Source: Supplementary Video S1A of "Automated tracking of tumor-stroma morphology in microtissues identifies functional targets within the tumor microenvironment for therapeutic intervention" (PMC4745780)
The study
The authors grow human prostate cancer cells together with cancer-associated fibroblasts (CAFs) in three-dimensional extracellular matrix, film the cultures live for up to weeks, and use automated image analysis to measure the shape, growth and movement of both cell types.

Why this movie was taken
It is one of three films comparing the same co-culture in different matrices (Matrigel, collagen type I, or a 1:1 mixture). This one is the Matrigel culture, without drug treatment. LNCaP tumour cells are seen in phase contrast (grey, no green label); PF179T CAFs express GFP (green). Cells were seeded as a single-cell suspension, about two tumour cells per fibroblast, in medium with 2% serum. Single panel, Incucyte FLR imaging. The culture lasted 14 days; the methods give one image per hour, but no clock or scale bar is printed. The field may shift or change focus between frames, because image capture was not perfectly steady.

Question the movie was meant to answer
How do the fibroblasts and tumour cells behave over time in this matrix, in shape, growth, movement and position relative to each other?

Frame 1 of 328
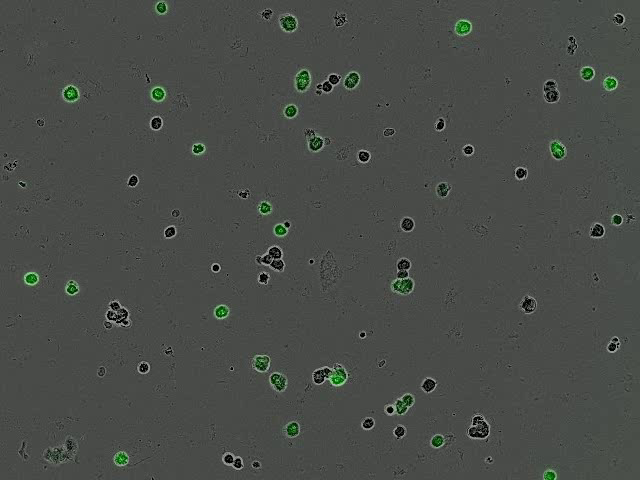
This co-culture puts two cell types that share prostate tumours into one matrix: LNCaP carcinoma cells, unlabelled, and PF179T cancer-associated fibroblasts expressing GFP. Matrigel is a soft basement-membrane gel rich in laminin and collagen IV, with little of the fibrillar collagen I that fibroblasts meet in stroma. LNCaP cells are epithelial and in other cultures divide slowly into cadherin-bonded clusters. Fibroblasts usually anchor through integrins, extend actin-driven protrusions and pull with actomyosin, so they can crawl, remodel matrix and gather neighbouring cells. The film asks whether they do so here, and whether the tumour cells grow alone or become organised around them.

At the start, both populations are still in the state left by detachment and seeding. Nearly every fibroblast is rounded, without the spindle body or long processes of a spread cell, so adhesions and a polarised cytoskeleton have probably not yet formed. The LNCaP cells are also round, mostly single or in pairs, with a few small clumps that probably survived dissociation or settled together. A few fibroblasts already touch tumour cells, but this early such contacts more likely reflect chance than recruitment. Small, irregular unlabelled bodies may be dying cells or fragments, so not every one should count as a living tumour cell.

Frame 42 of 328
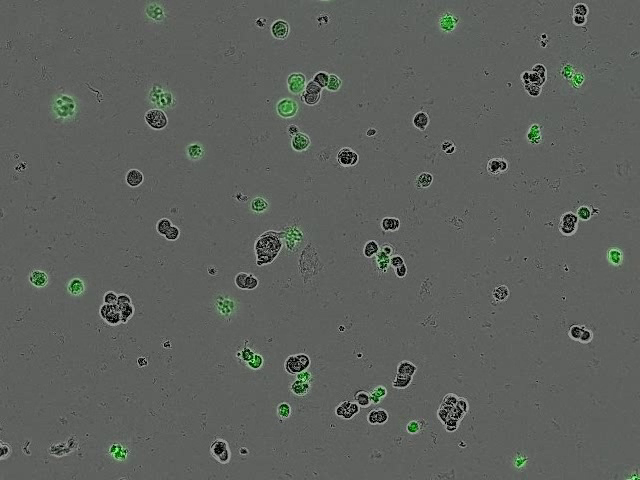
The two populations are diverging: over roughly 41 hours, the LNCaP cells build compact epithelial clusters while the CAFs still fail to spread. A loose tumour group near the centre draws together into one smooth-edged body, its cell borders becoming less distinct. Cadherin junctions and cortical tension probably drive this compaction. Several isolated tumour cells become doublets with no obvious neighbour arriving, so division is the likeliest cause, and other clusters enlarge, by division, merging or both.

No CAF forms a spindle. Many turn from smooth spheres into knobbly, lobed bodies, perhaps blebbing or making short protrusions with poor grip on the laminin-rich gel; early death is also possible, and defocus exaggerates it in some. Most stay near where they were seeded, but contact is not purely passive: the central cluster tapers toward a nearby CAF from about 20 h and touches it by about 30 h, while that CAF shifts about a body length. Tumour protrusion, CAF traction or both could do this. Both cell types and the gel texture between them also draw together by about 5%, so that shared movement is matrix deformation rather than migration.

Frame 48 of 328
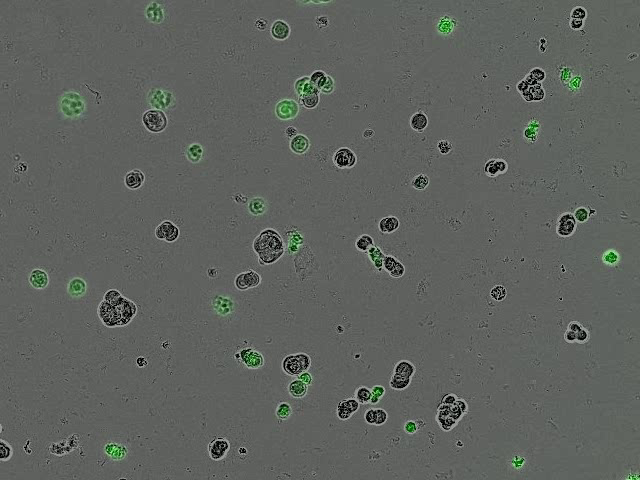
Heterotypic contacts are now tightening, while the LNCaP cells keep proliferating and compacting. Right of centre, a CAF wedged between a tumour cell and a tumour doublet closes the small gap to the doublet within about two hours. It then lengthens, so all three sit in a short chain. In the upper mixed cluster, the neighbouring CAF moves inward over several hours until it overlaps the tumour cells. Cell-cell adhesion plus actomyosin tension could produce both moves, but the movie cannot show whether the CAFs or the tumour cells supply the force. At close range CAFs may therefore help gather cells, yet distant CAFs remain rounded or lobed and nearly stationary.

Among LNCaP cells, an isolated doublet becomes a triplet with no visible arrival, most likely by division. The central cluster loses its tapered extension toward the adjacent CAF and rounds up, consistent with cortical tension and cohesion prevailing over outward extension.

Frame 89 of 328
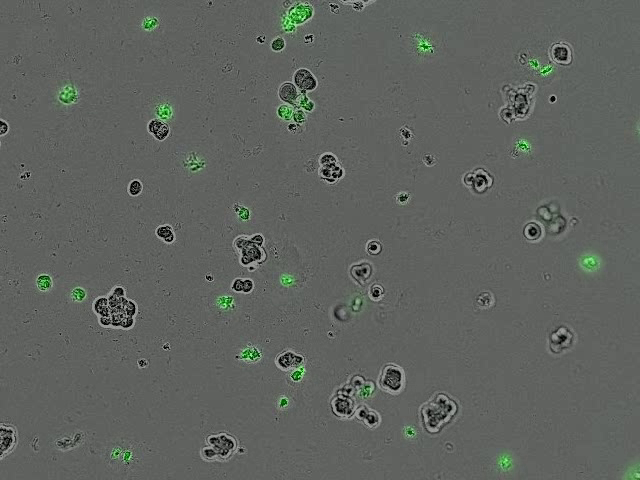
CAFs now act as local organisers over about 41 hours, although their grip on tumour cells is not permanent. At upper right, a tumour doublet stretches a taper toward a CAF pair, then rounds up much closer to it, as expected if a protrusion tethers and pulls it. In the upper mixed cluster, two nearby CAFs join and the cells sort, with tumour bodies on one side and CAFs on the other; stronger like-with-like adhesion could explain this. The lower tumour group also draws in around its CAF. Conversely, the three-cell chain comes apart after one tumour cell is stretched toward the CAF, and some of its cells leave the focal plane.

CAFs still lack spindles, but several extend short, star-like processes, and the one beside the central cluster moves about two body lengths, so at least some can crawl in this gel. The central and lower-left LNCaP clusters become lobed, perhaps through division, rearrangement or weaker cohesion; focus exaggerates the outlines, so this is weak evidence that compaction is unstable.

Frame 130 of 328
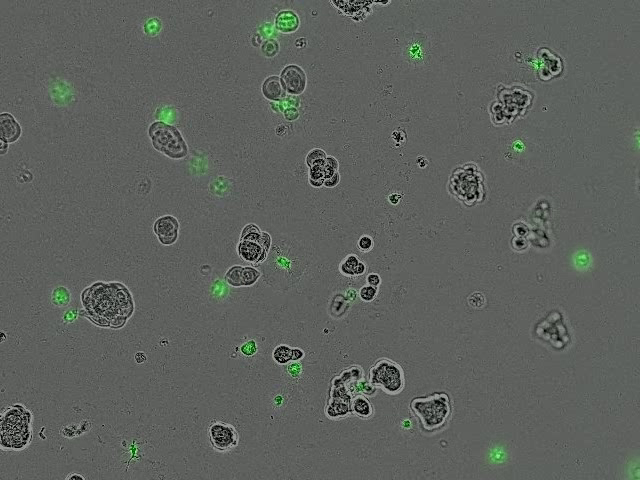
CAFs are becoming more active, mostly late in these roughly 41 hours, while others are lost. Near the lower-left edge, one of two touching CAFs loses its GFP within about six hours and leaves a dark remnant. Its partner stays compact, then puts out long, thin branching processes, the first clearly elongated fibroblast. It has probably gained enough integrin-based grip for actin-driven extension. In the upper left, two separate CAFs close more than half their gap, mainly in the last 14 hours or so, by crawling or traction through the gel.

At upper right, one of the paired CAFs loses its GFP within about two hours and leaves granules, as in death with membrane rupture. The survivor then extends a short process and makes contact with the tethered tumour group. The lower tumour cells consolidate into a crescent facing their CAF, and the large left cluster tapers toward neighbouring CAFs that have moved closer, consistent with local pulling.

LNCaP growth continues away from CAFs too: a small group on the right becomes a many-celled cluster. One isolated tumour cell shrinks, turns granular and fades, probably dying.

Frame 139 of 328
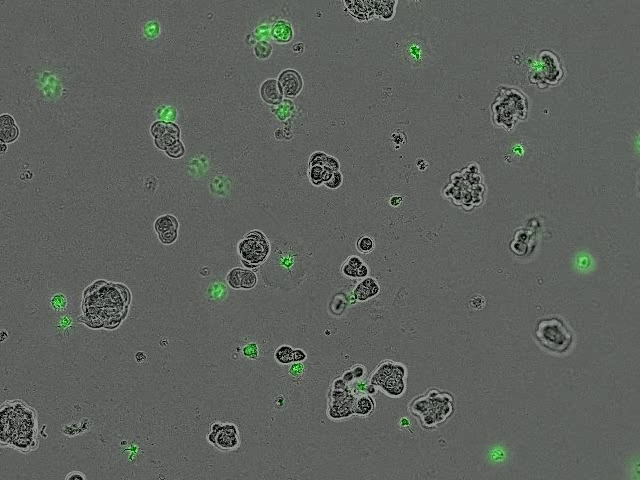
LNCaP clusters keep remodelling their cohesion, and over these roughly nine hours neighbours move in opposite directions. The smooth oval group under a CAF at upper left resolves within about three hours into distinct rounded cells and stays that way, while the central cluster draws its lobes into a rounder body. Shifts in cadherin adhesion relative to cortical tension, or rounding for division, could explain this. Because both changes persist side by side, focus alone cannot account for lobing.

Right of centre, a dumbbell-shaped tumour group compacts into one body and comes into contact with the adjacent CAF, probably through tumour cell adhesion, perhaps with CAF traction.

CAF spreading proves reversible: the branched fibroblast at lower left pulls in its long processes, suggesting weak anchorage. The approaching upper-left pair stops closing. Another small CAF, above and left of the lower tumour group, nearly loses its GFP signal at the end, possibly dying.

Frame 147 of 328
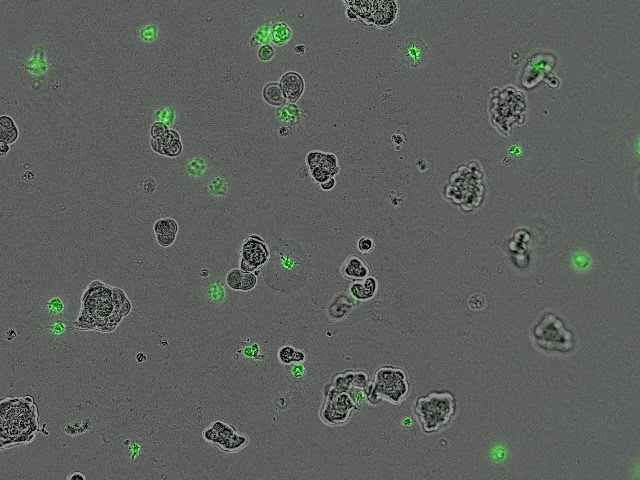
Two CAFs now show the protrusion and movement that traction needs. Beside the large left LNCaP cluster, the lower of two CAFs puts out long thin processes on opposite sides, one reaching the cluster. The tumour outline is drawn into a corner toward it within about three hours and stays that way, strengthening the case for local pulling through adhesion and actomyosin, although tumour cells could be extending outward themselves. At far upper left, another CAF travels about a body length in one direction over the eight hours, ending with several processes; it is probably crawling.

At upper right, the mixed group elongates and its CAF comes to overlap the tumour cells, while a small body protrudes from the far side. LNCaP clusters also reshape without CAFs: the isolated lower-left one stretches into an elongated, lobed body.

A small CAF above and right of centre loses its GFP and leaves a granular remnant, probably from death with membrane rupture.

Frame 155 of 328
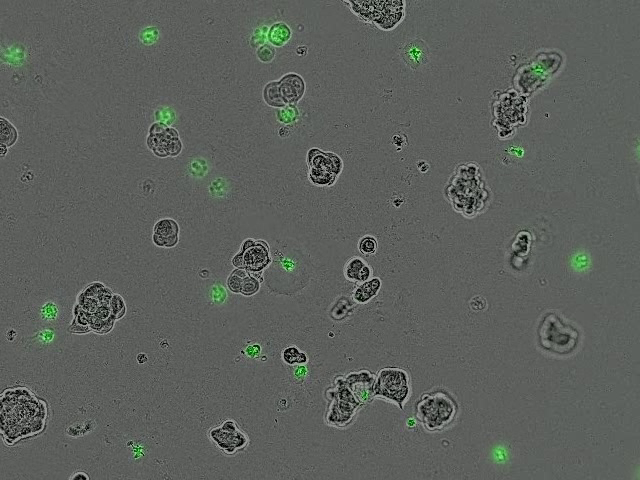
CAF movement and tumour-cell shape are coupled, though not as simple towing. Beside the large left LNCaP cluster, the lower CAF drifts steadily away over these eight hours while the tumour body hardly follows; the cluster becomes rounder and more lobed yet keeps a narrowed corner facing it. This weakens my reading that the CAF draws the cluster along: the tether may be slipping, or the cluster's cohesion resists it. In the lower group, the right-hand LNCaP cluster broadens against the crescent and grows a thin spike toward a small CAF, suggesting pulling or tumour-cell protrusion.

At upper right, the mixed group lengthens until it meets the neighbouring tumour cluster, forming one larger assembly. The far upper-left CAF turns outward and travels another one and a half body lengths, mostly in a late burst, trailing and leading with short processes.

Right of centre, the CAF touching the compacted tumour body loses its GFP abruptly, nearly all of it within an hour, about five hours in. Death with membrane rupture would explain this better than burial. LNCaP clusters remodel without CAFs too: one above centre absorbs its budding cell within an hour or so, and the elongated lower-left one shortens again.

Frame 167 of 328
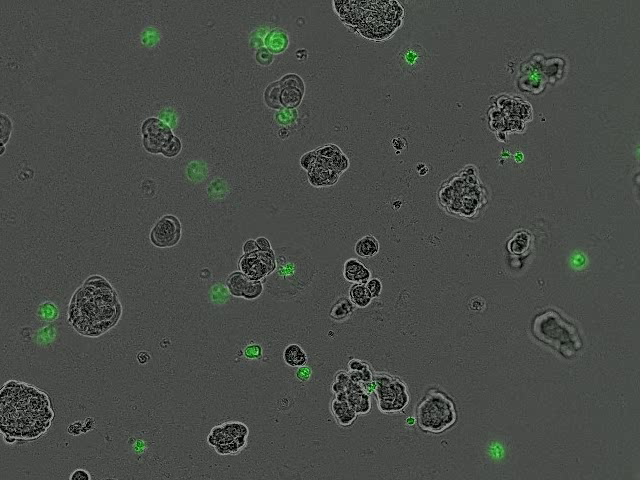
Tumour-cell cohesion is overcoming the extensions toward CAFs. In the large left LNCaP cluster, the corner facing the lower CAF withdraws within about four to six hours and the body compacts into a smooth oval, while that CAF loses its long processes. In the lower group, the right-hand cluster tapers toward the small CAF, then its spike becomes faint near the end; the CAF barely moves. Detachment followed by cortical contraction would explain both, although tumour protrusions could simply have retracted.

At upper right, the mixed group shortens and separates from its neighbour, so the larger assembly I described was only a temporary contact. LNCaP clusters also reshape independently: the one above centre broadens markedly, and the upper-left cluster smooths over, then becomes lobed again, showing reversible remodelling rather than one-way compaction.

Below the upper-right tumour cluster, what looked like one CAF draws out into two bodies joined by a neck, which then part. It may be a division, or two tightly packed fibroblasts crawling apart. The far upper-left CAF leaves the field along its outward course, strengthening the case for directed crawling. Most other CAFs remain compact or star-shaped.

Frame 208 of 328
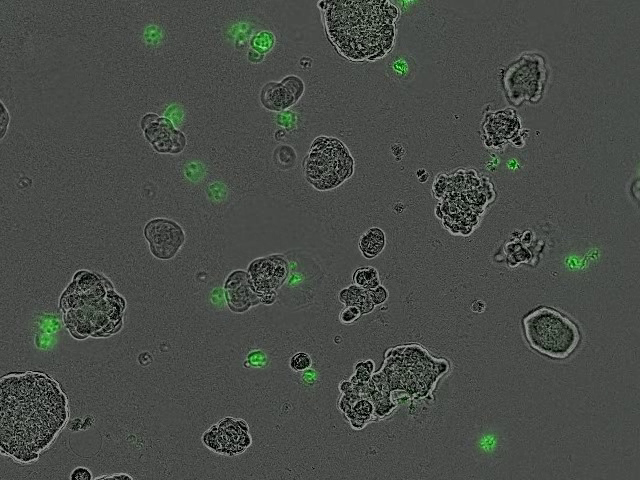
CAFs and LNCaP cells now build a larger mixed structure. In the lower group, the crescent's CAF moves about two body lengths toward the small CAF, and within about seven hours the small CAF and the rounded tumour cluster beyond it are drawn into contact. By about 20 hours most of the tumour mass has fused, with both CAFs along its concave underside, and the last trailing lobe then thins and is absorbed. This sequence supports CAF bridging and actomyosin traction followed by tumour-cell cohesion, though no force is measured. The star-shaped CAF beside the central cluster also comes into contact with it.

CAF fates diverge. The far-right one elongates into a branched shape, showing that Matrigel permits some spreading. The lower-left star-shaped one loses its GFP abruptly about 14 hours in and leaves a dark remnant, probably after membrane rupture. At upper right, GFP fades over about four hours as the tumour group compacts; death or burial could explain that.

LNCaP growth continues, clearest in the large lower-left cluster and the one right of centre, both without visible CAF contact. The small group at far right gains peripheral rounded bodies and becomes irregular, with parts at another depth.

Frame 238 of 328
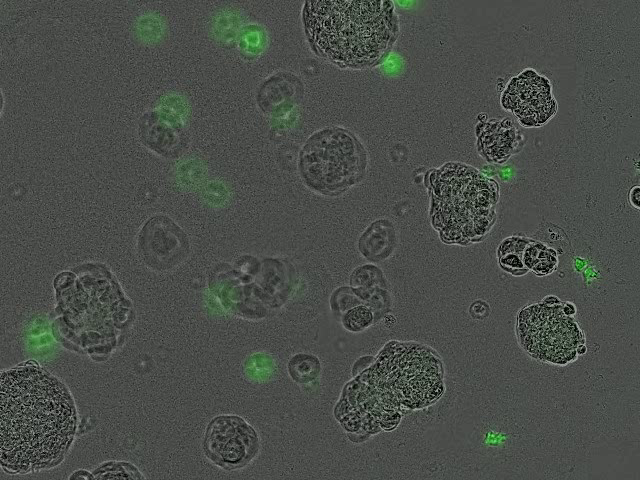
CAFs are lost from several tumour contacts while LNCaP cohesion continues without them. In the lower mixed group, the GFP of the CAFs on the concave underside fades out within about six hours. Over the same few hours, the CAF touching the central cluster loses most of its signal, and the one below the isolated tumour cell near the lower group drops by more than three-quarters in a single hour, leaving faint GFP remnants. Rupture of dying cells would explain these losses, although burial is possible under the lower mass.

Even so, over about 30 hours the lower mixed group loses its pointed extension, and its lobed and smooth parts draw closer around a narrowing notch where the CAFs sat. Cadherin adhesion and cortical tension probably drive this, since no CAF process is visibly pulling. The central cluster's lobes also press together without losing their separate outlines.

The far-right CAF withdraws its long branch by about 20 hours, so its spreading was reversible, and then resolves as two adjoining star-shaped bodies. LNCaP growth continues, clearest in the largest clusters and the one right of centre, whose edge nears a CAF pair. The small far-right group rounds up into compact bodies.

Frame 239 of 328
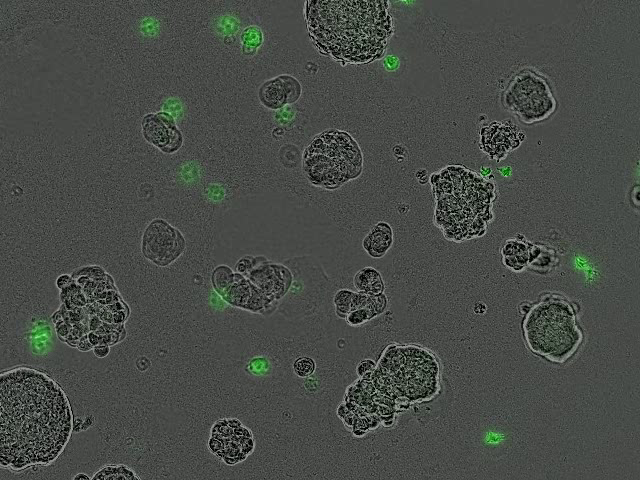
The co-culture shows no clear biological step over this hour; the apparent remodelling comes mainly from a focus shift, since clusters across the field sharpen or blur together while staying in place. The new plane shows that the structures occupy different depths in the Matrigel, so neighbours that look adjacent need not be touching.

The sharper view does show how the LNCaP cells are organised. The left cluster is a grape-like aggregate of rounded cells that remain individually distinct, while the largest lower-left cluster has a smooth, continuous margin. Differences in cadherin cohesion and cortical tension could maintain both forms under the same conditions. The central CAF-associated cluster still has separate rounded lobes. The lower mixed group remains connected, but its smooth and lobed parts are still distinct, so its integration is incomplete.

Upper-left CAFs resolve as compact, knobbly cells without long processes, confirming that poor spreading persists late in the culture.

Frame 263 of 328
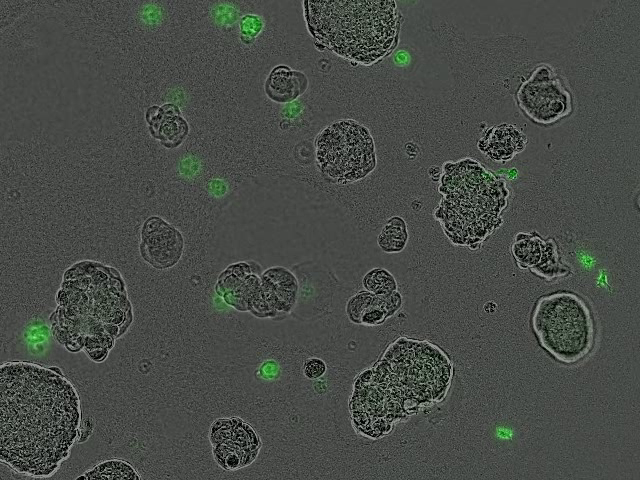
CAFs engage the growing LNCaP cluster right of centre, while tumour clusters move from loose aggregates toward cohesive bodies. The cluster's edge reaches the nearer cell of the CAF pair, so growth as well as CAF movement can create contact. That CAF sends a process outward from the rim, then loses its compact shape as faint GFP flecks appear over adjoining tumour cells. From about 17 hours in, the farther CAF extends a thin process to the rim and keeps it there. Tumour cells or their matrix may offer a firmer hold than the gel.

In the lower mixed group, the grape-like part smooths and broadens against the rounder part over about 20 hours, leaving one bean-shaped mass with a shallow notch. The left cluster packs more closely, though rim cells still bulge. Cadherin adhesion and cortical tension probably drive this, so loose and smooth forms look like interconvertible stages.

The CAF on the upper-left cluster loses about 60% of its GFP in one hour and stays dim, probably dying. At far right, two tumour bodies join into a group tapering toward two CAFs, which move slightly apart; no tether is visible, so pulling remains uncertain.

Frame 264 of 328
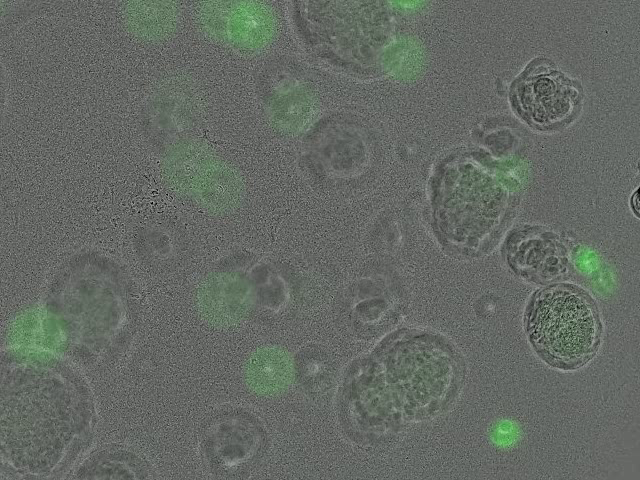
Neither population takes a clear biological step in this hour: the LNCaP clusters and CAFs keep their positions while a large, uneven focus shift blurs most of the field. The broad, pale GFP discs are therefore not CAFs spreading or changing expression, and the faded tumour clusters have not dissolved or died.

The change does bring some far-right structures into better focus. The large oval LNCaP cluster there has a dense, granular interior within a continuous margin, consistent with cohesive growth. The upper-right one shows individually distinguishable rounded cells in this plane, which by itself does not prove weaker compaction. The two-part group beside the far-right CAF pair looks rounder here, without an obvious taper. That is more likely a different optical plane than retraction within an hour, so it says nothing new about CAF pulling.

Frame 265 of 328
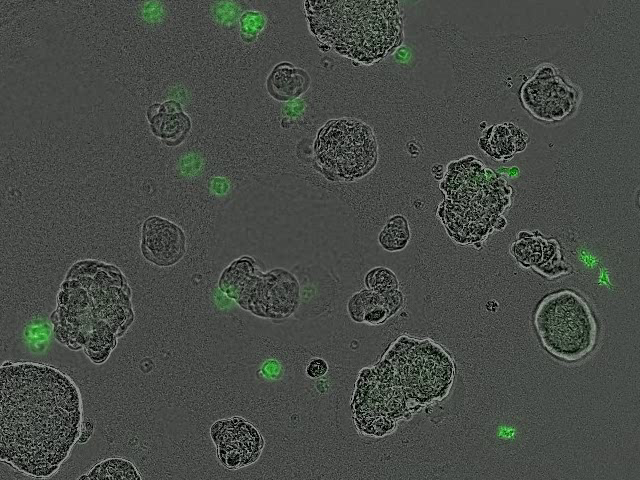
Neither population takes a clear biological step in this hour. Focus returns across most of the field, and the LNCaP clusters that had faded reappear intact in the same places, so they had not dissolved or died.

The sharper view shows LNCaP cohesion still varying between clusters. The large lower-left one has a smooth, continuous margin, while the left one keeps many bulging cells around its edge. The lower mixed group remains one bean-shaped mass with a notch, supporting lasting fusion. Different balances of cadherin adhesion, cortical tension and division could explain this range.

The far-right CAF pair resolves as two separate, star-shaped cells with short processes, whereas upper-left CAFs remain rounded. The tumour group beside the pair again narrows toward them, but a clear gap and no visible tether leave CAF pulling unproven. Only at the cluster right of centre is a CAF visibly attached: its thin process still reaches the tumour rim.

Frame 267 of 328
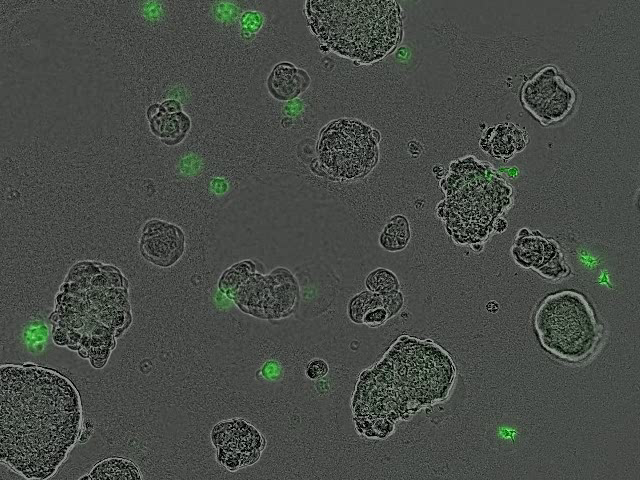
LNCaP clusters keep their overall organisation over these two hours while cells at some margins shift locally. In the left grape-like cluster, the rim cells bulge more separately and the lower end narrows, arguing against steady compaction. Weaker local cohesion or rounding for division could do this, although no division is resolved. The central cluster shows a small bud on its upper-right margin, and the isolated cluster above the grape-like one becomes less elongated. Focus was lost and recovered between these views, so a slightly different optical section could contribute to all three changes. The upper-right cluster shows a smooth, angular margin in place of rounded lobes, a difference the optical section could also explain.

CAFs remain nearly stationary. The far-right pair stays star-shaped and separate from the tumour group, with no gain in contact, and the CAF beside the grape-like cluster remains compact. Right of centre, the thin CAF process still reaches the tumour rim, but traction is not visibly reorganising the culture here.

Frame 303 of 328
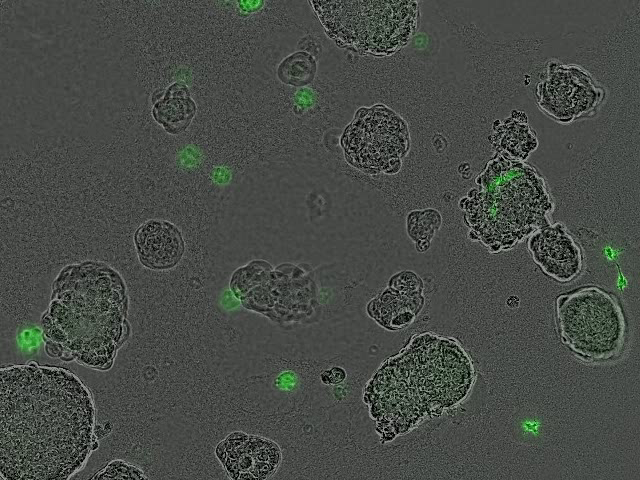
CAF material now spreads across the LNCaP cluster right of centre, while that cluster becomes the hub of a larger tumour assembly. The farther CAF, tethered by its process, is brought to the upper-right rim within about 10–16 hours, while GFP flecks from the first CAF already lie over the tumour cells. In roughly the last 8–12 hours these form a long, branched streak, so one or two CAFs may contribute. The tumour surface, or matrix deposited there, probably gives better grip than Matrigel alone, though the view cannot separate crawling over the cluster from entering it.

The two-part group at right loses its taper toward the far-right CAF pair, compacts into a smooth oval and touches the hub about 30 hours in. My taper-based case for pulling by that pair therefore weakens. The small granular cluster above also comes into contact. Gel landmarks spread apart by about 6% over this interval, so these joins need growth, adhesion or traction rather than passive crowding. The far-right pair becomes linked by a thin process near the end.

The left grape-like cluster broadens and smooths, showing that its late bulging was not lasting.

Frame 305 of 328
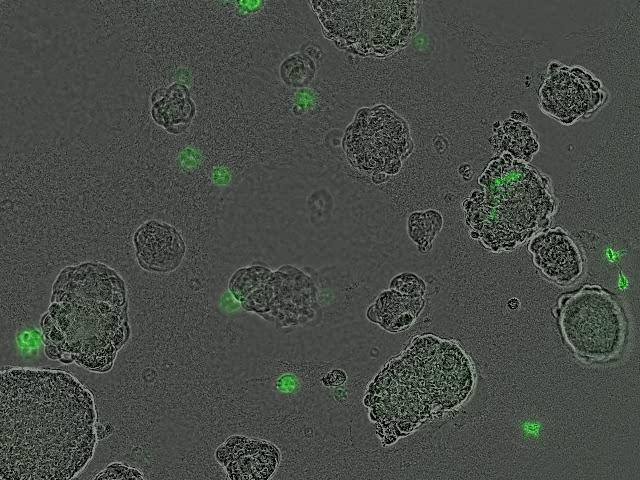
The co-culture holds its organisation over these two hours. Neither population visibly migrates, and the hub right of centre keeps both neighbouring LNCaP clusters in contact after a large focus loss and recovery, so these joins are not momentary, though the clusters have not merged. Cadherin adhesion probably holds them together while each keeps its own boundary.

The CAF on the hub still forms a branched GFP streak over the tumour cells. Its lower arm is fainter, which could mean slight withdrawal or a different optical section. The far-right CAFs stay star-shaped. The lower one still points a thin process at its partner, but the link is less clearly continuous, so stable coupling between them is unproven.

Large LNCaP clusters also contain a weak, diffuse signal without CAF-like outlines. Because these tumour cells carry no GFP, it is probably autofluorescence from thick tissue, although buried CAFs cannot be excluded, and should not be read as widespread CAF invasion.

